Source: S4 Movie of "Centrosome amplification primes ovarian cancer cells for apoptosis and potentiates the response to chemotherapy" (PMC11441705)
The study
The authors use OVCAR8 human epithelial ovarian cancer cells in which doxycycline can induce PLK4 overexpression to produce extra centrosomes. They film control and induced cells, untreated or with chemotherapy (Carboplatin, Paclitaxel), and track single cells and their progeny.

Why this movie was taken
It gives reference examples of the categories used to score mitosis. There are eight panels, two rows of four, each one example with the authors' category name printed on it. Six panels show H2B-RFP (chromatin) alone in inverted gray, dark on light; the two at lower right show brightfield in gray with H2B-RFP in yellow. Black arrows in the first frame point to the cell to follow; white outlines are added later in the two lower-right panels. Each panel has its own clock, starting at -40 min and ending at a different time (30 to 930 min); time zero is not defined. Long-term imaging was every 10 min, 20× spinning disk, 10 slices 3 µm apart. Scale bar 20 µm. Which panel had which treatment or PLK4 induction is not stated.

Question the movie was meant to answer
How do the chromatin and the cell behave through mitosis in each example, and what distinguishes the examples?

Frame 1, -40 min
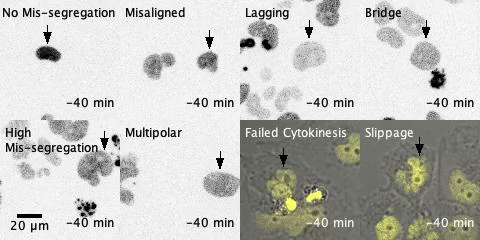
These are ovarian cancer cells approaching mitosis, with H2B-RFP marking their chromatin. Normally the chromosomes condense, the nuclear envelope breaks down, and centrosomes organize a two-poled spindle. The spindle assembly checkpoint delays anaphase until kinetochores are attached; sister chromatids then separate and cytokinesis splits the cell. Extra centrosomes can build additional poles or promote faulty attachments, and paclitaxel disturbs spindle microtubules, while carboplatin damages DNA that may enter mitosis unrepaired. The eight examples show where this sequence can fail, though which cell had which treatment is not given.

The arrowed cells still appear to be in interphase: their chromatin fills nuclei with mostly defined outlines, and no metaphase plate or separating sets are visible. The nucleus in the no mis-segregation example is compact and dense, which could mean early condensation or simply more H2B-RFP. The multipolar, lagging and bridge examples start with smooth, rounded or oval nuclei, whereas the high mis-segregation and slippage cells have lobed ones, as does the failed cytokinesis cell, perhaps relics of an earlier abnormal division. Beside the bridge cell, a neighbour's chromatin is a ragged, condensed clump with a paler centre, probably a prometaphase ring. The fragmented, intensely labelled bodies near the high mis-segregation cell look more like a dying cell.

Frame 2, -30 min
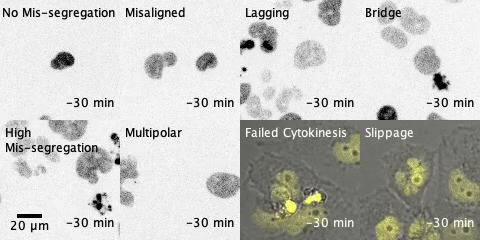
The followed cells are still before nuclear envelope breakdown, but some may be preparing for it. The nucleus in the no mis-segregation example travels about 13 µm and changes from a bean to a notched, two-lobed shape with its edge still smooth. That suggests the nucleus is being carried and deformed by cytoskeletal forces as the cell migrates or begins rounding, rather than chromosomes separating.

The misaligned and bridge nuclei both become more compact, shrinking by roughly a tenth while their H2B-RFP gets denser by about as much. Both would fit early condensation, though cell rounding or a shift in focus could also concentrate the signal. The lagging and multipolar nuclei hardly change. In the failed cytokinesis and slippage cells, round H2B-poor areas, probably nucleoli, persist within the lobed nuclei, arguing against late prophase.

The bridge cell's neighbour keeps its chromatin condensed but rearranges it into an irregular clump with projections, consistent with chromosomes still congressing; no anaphase is visible.

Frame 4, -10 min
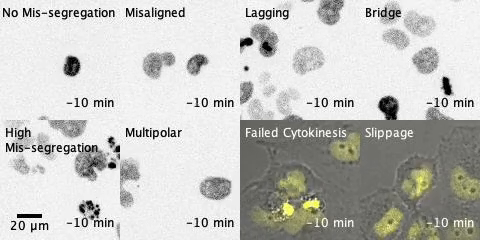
Several followed cells now seem to be entering prophase, as condensin and mitotic kinases compact the chromatin inside nuclei that still look bounded. The multipolar nucleus shrinks by about a tenth and gains a denser rim, the bridge nucleus turns granular, and the high mis-segregation nucleus coarsens and darkens around a deeper cleft. The no mis-segregation nucleus rounds into an oval with coarse internal texture, but is hardly smaller and no denser overall than before, so its texture is the only sign of condensation. The misaligned nucleus, a bean again, loses about half of the small density it had gained, which weakens my earlier suggestion that it was condensing.

The slippage cell retracts its margins and draws its lobes together, consistent with early mitotic rounding, although one nucleolus-like area remains. In the failed cytokinesis cell these areas fade, probably through nucleolar disassembly, though defocus could contribute.

The bridge cell's neighbour gathers its ragged chromosomes into a plate by -20 min and still holds it at -10 min. This supports the prometaphase reading; its checkpoint may still be delaying anaphase.

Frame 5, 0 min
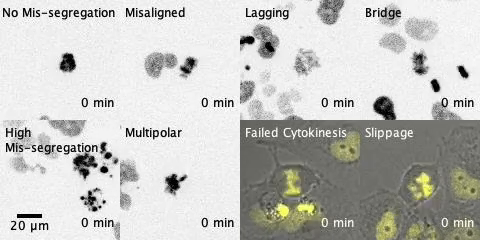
The followed cells are now crossing nuclear envelope breakdown, which probably defines time zero. Within 10 min most bounded nuclei give way to ragged clumps of condensed chromosomes, consistent with prometaphase: Cdk1 activity dismantles the lamina and microtubules begin capturing kinetochores. The no mis-segregation cell is the least clear, its dense chromatin still a compact, lumpy body. The failed cytokinesis and slippage cells have also rounded, their edges now mostly smooth around the chromatin.

The lagging cell's chromosomes are still loose and thread-like, while the multipolar cell has a dense clump with a projecting arm. That clump sits about 34 µm from the earlier nucleus while neighbours stay put, so an elongated cell probably retracted as it rounded. The misaligned cell shows paler chromatin beside its main mass, but unaligned chromosomes are normal this early. No defect yet distinguishes the examples.

The bridge cell's neighbour has completed anaphase separation: its plate is now two compact parallel bars about 24 µm apart, so its checkpoint has been satisfied or overridden.

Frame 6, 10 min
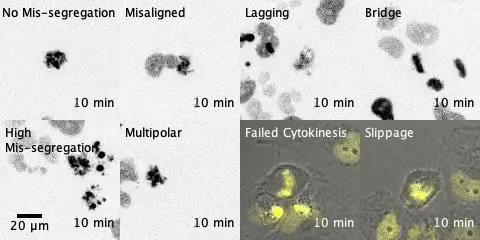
The spindles are now capturing and sorting chromosomes, and the bridge cell is fastest: its ragged clump has become a compact, narrow bar within 10 min, consistent with a metaphase plate seen edge-on. Most kinetochores there are probably attached to opposite poles, although a bar cannot reveal faulty attachments or linked sister chromatids.

The other cells look less organized. The lagging cell's loose chromosomes contract around a clear centre, probably a prometaphase ring surrounding the forming spindle. The no mis-segregation, high mis-segregation and multipolar cells keep coarse, irregular clumps, so even the cell labelled normal is not yet aligned. The failed cytokinesis cell bends its chromatin into an arc, which could be a tilted ring or a plate distorted by extra poles. The slippage cell stays rounded, with its chromosomes drawn toward the middle.

The bridge cell's neighbour keeps two separate chromatin masses; one is now paler and broader, perhaps beginning telophase decondensation, though rotation or defocus could contribute.

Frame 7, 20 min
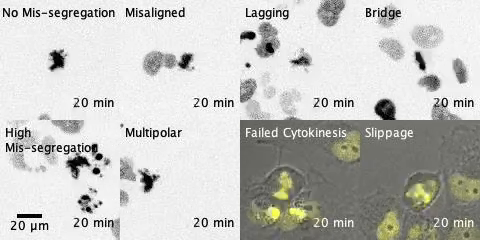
The spindles are now drawing loose chromosomes into denser arrays, and pole number may be starting to separate the examples. The multipolar cell's clump becomes a branched, roughly three-armed mass, as expected when chromosomes align between three or more poles. The high mis-segregation cell forms a bent band with a side arm, also suggesting extra poles, although a tilted plate or incomplete congression remains possible.

The lagging cell's ring collapses into a short, ragged bar, while the no mis-segregation cell tightens its clump without a clean plate. The bridge cell holds its plate, so anaphase has not begun. The failed cytokinesis cell keeps its chromatin bent, and the slippage cell, now rounder, has chromatin in uneven patches.

The misaligned cell compacts most of its chromosomes but leaves a small pale piece off one side, probably a chromosome not yet captured from both poles. The smooth, pale, round nucleus touching it belongs to a neighbour that was there from the start. Both daughter masses of the bridge cell's neighbour are now broader and paler, strengthening the case for telophase decondensation.

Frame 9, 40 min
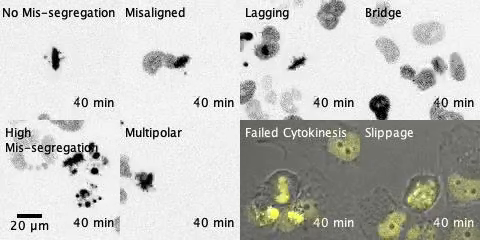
The bridge cell has satisfied or overridden its checkpoint and segregated its chromosomes: by 30 min its plate has become two compact bars about 21 µm apart, and by 40 min both are broader, paler masses, consistent with telophase decondensation. No strand is visible between them, so any bridge is probably too thin or too faint here.

Other spindles are still congressing chromosomes. The no mis-segregation cell converts its clump into a narrow plate, with a few specks on either side that probably still await alignment. The lagging cell tightens its bar. The misaligned cell forms a slanted plate with one small speck apart, a candidate unaligned chromosome.

The high mis-segregation cell pulls its side arm into a thicker bar with a nearby fragment, weakening my extra-pole suggestion. The multipolar cell loses its three arms to a lumpy cluster, perhaps through spindle rotation or pole rearrangement. The failed cytokinesis cell straightens its chromatin. The slippage cell stays round but scatters its chromatin in granules, with no plate, suggesting an ineffective spindle.

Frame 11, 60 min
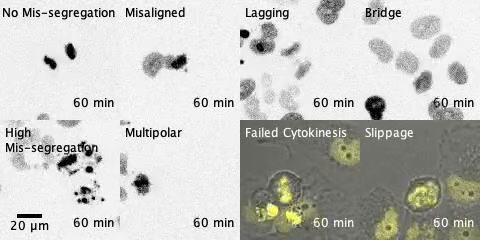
The spindles now diverge at the checkpoint: two more cells enter anaphase while the others hold. The no mis-segregation cell gathers its outlying chromosomes into a nearly clean plate by 50 min, with faint specks left on one side, then separates two compact sets about 18 µm apart by 60 min, with nothing visible between them. This shows that late congression need not prevent clean segregation.

The lagging cell separates its sets by 50 min, leaving faint chromatin between them. That is probably a chromosome attached to both poles, an error the checkpoint does not detect (PMC2719800). By 60 min both masses are paler and broader, consistent with telophase, and only a faint trace of the laggard is left. The bridge cell's daughters re-expand into smooth oval nuclei, still without a visible strand.

The misaligned cell keeps its speck beside the plate, supporting an unaligned chromosome that may be delaying anaphase. The high mis-segregation cell also retains fragments beside its bar. The multipolar cell rearranges its cluster without separating it. The failed cytokinesis and slippage cells stay rounded, with chromatin still undivided.

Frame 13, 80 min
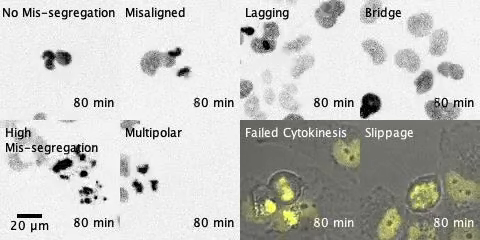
The multipolar cell has entered anaphase and split its chromosomes three ways: its cluster opens into a sharp three-armed plate by 70 min, then three compact masses by 80 min. This points to a tripolar spindle and suggests the earlier lumpy cluster was a tilted or still-sorting version of it. Extra centrosomes could supply the poles, though a fragmented pole could too. Dividing two sets of sister chromatids among three poles should leave the masses aneuploid.

The misaligned cell holds its plate and speck through 70 min, then separates two sets about 16 µm apart by 80 min. The speck is no longer distinct, and one set now lies within about 5 µm of where it was, so its chromosome probably attached late or was swept into that set.

The no mis-segregation daughters draw closer together as their chromatin broadens, consistent with telophase and respreading. The lagging daughters keep decondensing. The bridge daughters stay smooth and oval, while one daughter nucleus of their neighbour becomes pinched, probably squeezed as that cell moves. The high mis-segregation and slippage cells remain undivided; the failed cytokinesis cell's chromatin looks two-lobed but not clearly separated.

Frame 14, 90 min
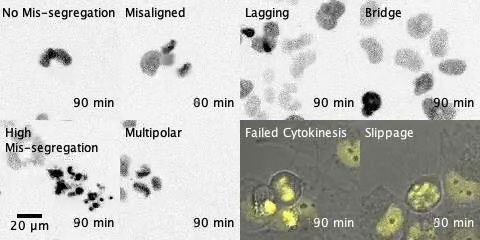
The high mis-segregation cell now appears to enter anaphase, the last of the six cells shown by H2B-RFP alone to do so. Its thick bar is replaced within 10 min by two dense, ragged masses about 11 µm apart, one covering nearly twice the area of the other, with fainter chromatin trailing beside it and several clumps nearby. Some of those clumps were probably chromosomes that never joined the plate, so the checkpoint may have been satisfied or overridden despite them. Others may belong to the adjacent fragmented, probably dying cell, so I cannot count what is lost.

The multipolar cell keeps three separate sets, each now broader and paler, consistent with telophase. One is long and curved and another small and oval; the largest holds about 1.5 times the H2B-RFP signal of the smallest, supporting unequal shares. The misaligned cell's sets begin to soften too. The no mis-segregation daughters spread into a touching arch, probably overlapping nuclei rather than rejoined chromosomes.

The pinched nucleus of the bridge cell's neighbour is a smooth oval again, so that deformation was transient. The failed cytokinesis and slippage cells stay rounded and undivided.

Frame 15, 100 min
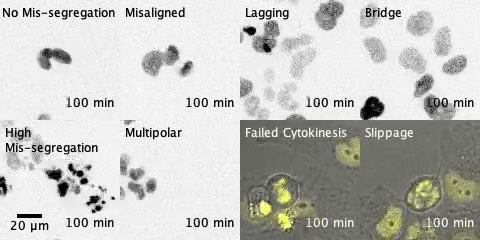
The daughters are leaving mitosis: as Cdk1 activity falls, chromatin loosens and nuclear envelopes probably reform around whatever each spindle pole received. The multipolar cell shows this best: its three bars become paler, smoother, rounder masses, still separate and close together. That fits three nuclei forming, but H2B-RFP cannot show whether cytokinesis partitions them.

The no mis-segregation arch now resolves into two smooth nuclei touching at one end, supporting overlap. One misaligned daughter broadens and slides over the neighbour's small round nucleus, so together they look like one large oval, while its sister lies free and looks smaller. Their dense parts are about equal in size and density, so they are decondensing together.

The high mis-segregation cell's two masses move only about 1 µm further apart and gain more solid outlines, supporting late anaphase. Paler chromatin forms an arc outside both, probably unincorporated, while nearby round fragments rearrange, their origin still uncertain.

The failed cytokinesis cell keeps its joined lobes with no furrow. The slippage cell becomes slightly oval, but its coarse chromatin remains undivided.

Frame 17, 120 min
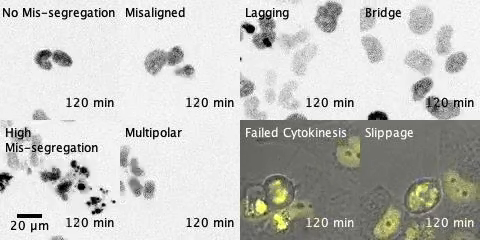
The high mis-segregation cell is now leaving mitosis despite its errors: its two ragged masses turn paler and broader while staying apart, consistent with telophase decondensation. The arc of paler chromatin that lay outside the sets now presses against one of them, so some chromosomes that missed the spindle may be joining that nucleus. Many round bodies beside them stay compact and intensely labelled, which favours a dying cell's pyknotic chromatin over lost chromosomes, since mis-segregated chromosomes would probably loosen too, though some fragments could still belong to this division.

The multipolar cell's three masses become smoother and paler but remain separate, supporting three interphase-like nuclei. The free misaligned daughter loosens into a rounded nucleus with a pale tail. Once the overlapping neighbour's signal is set aside, the two daughters hold similar H2B-RFP, so a grossly unequal division is unlikely, although one chromosome would not show. One no mis-segregation daughter opens into a C shape, common as chromatin re-expands around the former pole. The lagging and bridge daughters barely change.

The failed cytokinesis cell's lobes merge into a curved mass, then rearrange into uneven patches, so they were not separated sister sets. It and the slippage cell remain rounded and undivided two hours on, consistent with prolonged checkpoint arrest.

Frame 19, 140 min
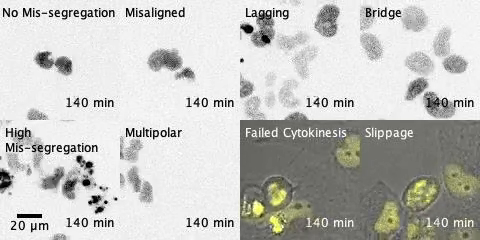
The daughters are rebuilding interphase nuclei, and the tripolar division may now be resolving into separate cells. One multipolar nucleus moves steadily away, roughly 13 µm in 20 min, while the other two stay side by side and elongate. In colorectal cancer lines, 40-67% of cells that segregated chromosomes to several poles failed to complete cytokinesis (PMC2719800). That could explain this pairing, but no cell borders are visible.

One high mis-segregation mass re-expands into a smoother, paler, lobed nucleus; its sister becomes crescent-shaped with a denser core and a pale lobe where the stray arc had been. Irregular outlines are expected when an envelope forms around scattered chromosomes. The neighbouring round bodies remain compact, further favouring a dying cell.

The free misaligned daughter keeps an irregular, tailed outline. Its sister overlaps the neighbour's round nucleus, which exaggerates the difference in their size. The no mis-segregation daughters move slightly apart as distinct nuclei, and the lagging and bridge daughters barely change. The failed cytokinesis and slippage cells remain rounded without furrows, their chromatin shifting but undivided.

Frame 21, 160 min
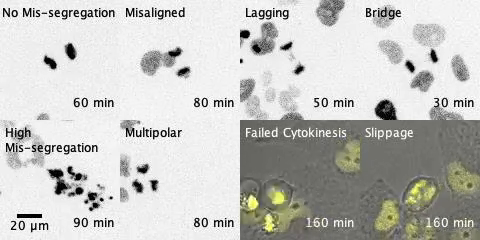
Only the failed cytokinesis and slippage cells advance here; the other six clocks jump back to 30-90 min and hold an anaphase frame, so their dense chromosome sets are a replay, not daughters re-entering mitosis.

The failed cytokinesis cell remains in mitosis: its chromatin curls around a paler centre at 150 min, then gathers into a more compact mass by 160 min. A tilted plate or ring turning with an unstable spindle could produce this. The cell remains round without a furrow, so cytokinesis has not yet been attempted. The slippage cell also stays rounded, its coarse chromatin scattered with no stable plate, consistent with continued checkpoint arrest.

The held anaphases separate the other categories: two clean sets in the normal cell, faint chromatin left between the lagging cell's sets, and three sets in the multipolar cell. The misaligned example differs mainly before anaphase. The bridge cell's sets show at most a very faint strand between them, near the limit of what this frame resolves.

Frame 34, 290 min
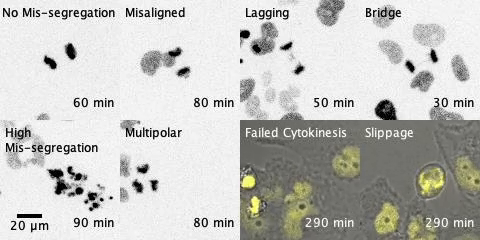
The failed cytokinesis cell finally leaves mitosis, about three hours after envelope breakdown, without any lasting division visible. Its chromatin stretches into a curved band by 180 min and into two unequal, still connected masses by 190 min. By 200 min the rounded cell has become irregular and blebbed, with one dense chromatin mass and several smaller patches spread towards its margins. This fits an abnormal anaphase, perhaps multipolar, with cortical actomyosin contracting at poorly placed furrows. By 220 min the cell is rounder again around a large and a smaller mass, suggesting that the furrowing regressed. It then flattens, and by 250-290 min its chromatin is a paler, lobed nucleus, probably with small separate pieces nearby. The exit probably leaves the genome largely in one cell, though a neighbour overlaps it.

The slippage cell stays rounded throughout: its coarse chromatin keeps rearranging, with no plate, separation or furrow, so it is still in prolonged arrest.

The other six panels remain held, but the bridge frame has sharpened enough to show a thin, faint thread of chromatin joining the two sets, absent between the normal cell's sets. Under-replicated or fused chromosomes could cause it.

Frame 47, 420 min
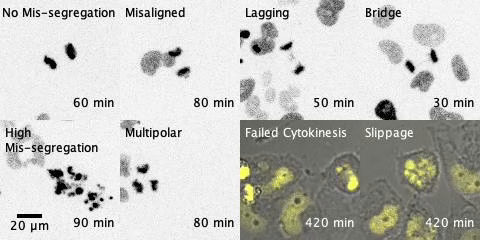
The slippage cell now escapes its long arrest, about six hours after envelope breakdown, without any lasting anaphase. It is still round at 310 min, with chromatin in an uneven ring. At 320 min the chromatin lies in two blocks side by side, but it is a ring again by 330 min, so this was a rearrangement or a ring seen from the side, not segregation. The cell becomes irregular and contracts into a pear shape around gathered chromatin at 360 min. By 400-420 min it has respread, and its chromatin forms many smooth, rounded lumps within one cell outline. Slow cyclin B loss as the checkpoint weakens (PMC7098889) probably lowered Cdk1 activity, so envelopes formed around scattered chromosome groups, leaving a multimicronucleated cell that probably keeps its replicated genome. Apoptotic fragmentation can look similar, but respreading argues against it.

The failed cytokinesis cell stays in interphase. As the overlapping neighbour separates from it, one border surrounds its lobed nucleus and a paler chromatin body, supporting undivided exit. Another neighbour loses its nucleoli, condenses its chromatin and rounds up between 380 and 420 min, entering mitosis.

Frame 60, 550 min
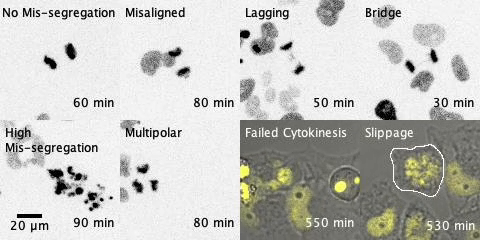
The slippage cell completes its return to interphase without dividing. From 420 to 530 min it flattens and widens from about 30 to 40 µm, and its chromatin lumps grow paler and looser, as expected when Cdk1 activity stays low and small nuclei decondense. The outline drawn at 530 min, where its clock stops, encloses all the lumps within one border, supporting a single multimicronucleated cell and further weakening apoptosis.

The failed cytokinesis cell also stays in interphase: its main nuclear lobe rounds slightly as the extension beside it fades, and the paler body persists, with no new furrow.

Its rounded neighbour forms no plate. Its chromatin instead gathers into a large, smooth, dense mass and smaller bodies by 480 min, which look like one large and one small globule by 550 min. So dense a globule could be pyknotic, but the cell stays round with a smooth margin and clear cytoplasm. In this study's own example of death in mitosis (S1 movie), the cell collapses into granules within about 20 min. A prolonged mitotic arrest with clustered chromosomes therefore fits better than death.

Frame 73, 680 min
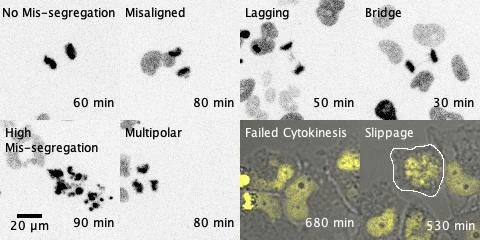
The failed cytokinesis cell's rounded neighbour now returns to interphase, showing that its long rounding was a mitotic arrest it could survive. At 570 min it is still round with a large and a small dense chromatin globule; by 590 min these move together to one side, with only a faint patch elsewhere in the cell. At 600 min the cell briefly elongates with nearly all its chromatin at one end and a small spot at the other, then is rounder again by 610 min, perhaps an abortive furrow. It loses its round outline by 620-640 min and respreads, while the dense mass becomes a broader, paler, textured nucleus by 660-680 min. Cdk1 activity has probably fallen, letting the cortex relax, the cell re-adhere and its chromatin decondense. No plate or lasting furrow was seen, so this resembles slippage with clustered rather than scattered chromosomes, but the panel edge cuts off part of the cell and could hide a division.

The failed cytokinesis cell itself remains undivided in interphase. Its lobed nucleus shows the extension clearly again and the small pale body stays nearby, so that extension's fading was probably rotation or focus.

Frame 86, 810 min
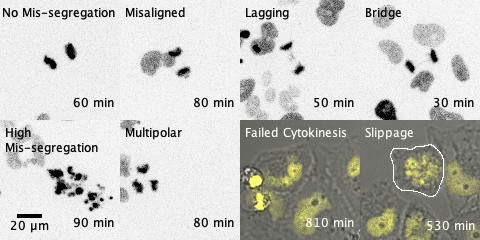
The failed cytokinesis cell remains in interphase as one large, flattened cell, more than 13 hours after envelope breakdown. No rounding, recondensation or late furrow appears. A continuous margin encloses its curved nucleus and the small pale body, which shifts closer to the main lobe and probably is a micronucleus. The nucleus wraps around granular cytoplasm; clustered centrosomes and organelles could hold it in this shape, but neither is labelled.

Its neighbours are moving. The large nucleus next to it shifts about 17 µm away and tilts, with its nucleolus-like spots intact, consistent with migration in interphase. The neighbour that left mitosis without a visible plate keeps a paler nucleus as it drifts partly out of view, supporting its return to interphase.

The two small, rounded cells at the panel's edge are almost certainly dead rather than newly dying. They have held the same intensely dense chromatin, one as a smooth globule and the other as a lumpy bar, in granular cytoplasm since before the followed cell entered mitosis. That matches the dead cells in this study's S1 movie.

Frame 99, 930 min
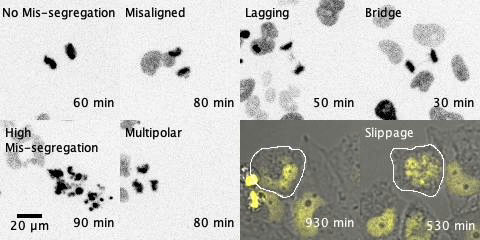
The failed cytokinesis cell ends as it began this stretch, a single interphase cell about 15 hours after envelope breakdown. Its chromatin stays in an arc of unequal, touching lobes with the small pale body alongside, and the outline drawn at 930 min encloses them all within about 44 µm. This supports one cell keeping most or all of its replicated genome, in either a lobed nucleus or several touching ones. The large neighbour keeps its nucleolus-like spots. The two dead cells beside it stay dense and inert, as they have throughout, so they say nothing about this cell's fate.

Both outlined cells exit undivided, but differently: the failed cytokinesis cell attempts an abnormal division, whereas the slippage cell never lastingly segregates its chromosomes and becomes multimicronucleated. The other six do reach anaphase, and differ in what happens around it: a speck off the plate, chromatin left between the sets, a faint thread joining them, scattered pieces, or a third set.

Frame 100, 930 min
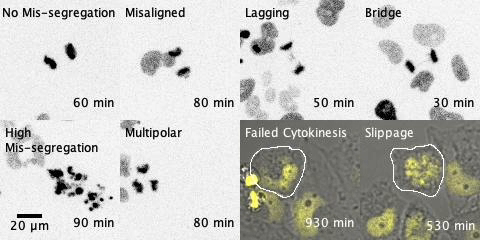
The cells do not change here: all eight clocks are stopped and every nucleus and outline is identical, with only the authors' failed cytokinesis label returning. The held frame therefore adds no time, and cannot show whether either undivided cell later re-enters mitosis, arrests or dies.

It does leave the two mitotic exits side by side. The failed cytokinesis cell keeps its chromatin in an arc of large, touching lobes within one border, while the slippage cell keeps many small lumps. This fits envelopes forming around a few large chromosome masses after an attempted division in the first, and around scattered chromosomes without segregation in the second. Both probably retain their replicated genome and all their centrosomes; in other cells, such doubling makes multipolar spindles more likely at the next mitosis. Whether PLK4 induction or chemotherapy caused either outcome remains unknown.

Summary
In mitosis, chromosomes condense, a spindle captures their kinetochores, and the checkpoint delays anaphase until they are attached. All eight ovarian cancer cells appear to pass envelope breakdown by about 0-10 min, with H2B-RFP-marked chromatin turning from bounded nuclei into ragged clumps. Six then separate chromosomes: the bridge cell by 30 min, lagging by 50, no mis-segregation by 60, misaligned and multipolar by 80, and high mis-segregation by 90. Their chromatin later decondenses, in the multipolar cell as three unequal nuclei.

Two cells stay rounded much longer, consistent with checkpoint arrest. The failed cytokinesis cell pulls its chromatin into two connected masses at 190 min and becomes blebbed, with several masses, around 200. It rounds again by 220 and flattens by 250-290 with a lobed nucleus, still undivided at 930. The slippage cell never forms a stable plate; by 400-420 min it respreads with many small nuclear lumps and stays undivided to 530. Both probably keep their replicated genomes.

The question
The movie answers this partly. Clean separation (60 min), faint chromatin between sets (lagging, 50 min), three sets (multipolar, 70-80 min) and exit without lasting segregation (slippage, 400-530 min) are clear. Misalignment is a speck beside the plate at 40-70 min, before an ordinary-looking anaphase at 80 that gives daughters with similar total H2B-RFP. Failed cytokinesis shows attempted division around 190-200 min, then one outlined cell at 930, although a neighbour overlaps it during exit. The bridge is only a very faint thread, seen in the held 30 min frame and not when that time first plays. Fragments from a dying cell confuse high mis-segregation at 90. Spindles, kinetochores and centrosomes are unlabelled, so causes are inferred; treatment is not stated.

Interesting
1. The high mis-segregation, failed cytokinesis and slippage cells all enter mitosis with lobed nuclei. An earlier abnormal division may predispose cells to another. Confidence is low: these are chosen examples, and the misaligned nucleus is also notched. Tracking lineages and scoring nuclear shape before mitosis would test it.

2. The bridge and lagging cells reach anaphase first, whereas the misaligned cell waits with its speck. Linked chromatids and doubly attached kinetochores may escape the checkpoint while unattached ones delay it; the second is known to go undetected (PMC2719800). Confidence in the timing is good, in the explanation low, with one cell each. Comparing many cells with labelled Mad2 and kinetochores would test it.

3. After the tripolar division, one nucleus moves about 13 µm away between 120 and 140 min while two stay paired. One furrow may have failed, leaving a binucleate cell; in colorectal cancer lines 40-67% of cells with multipolar segregation failed cytokinesis (PMC2719800). Confidence is low because no cell borders are visible. A membrane marker and labelled centrosomes would show who shares a cell and how many centrosomes each inherits.

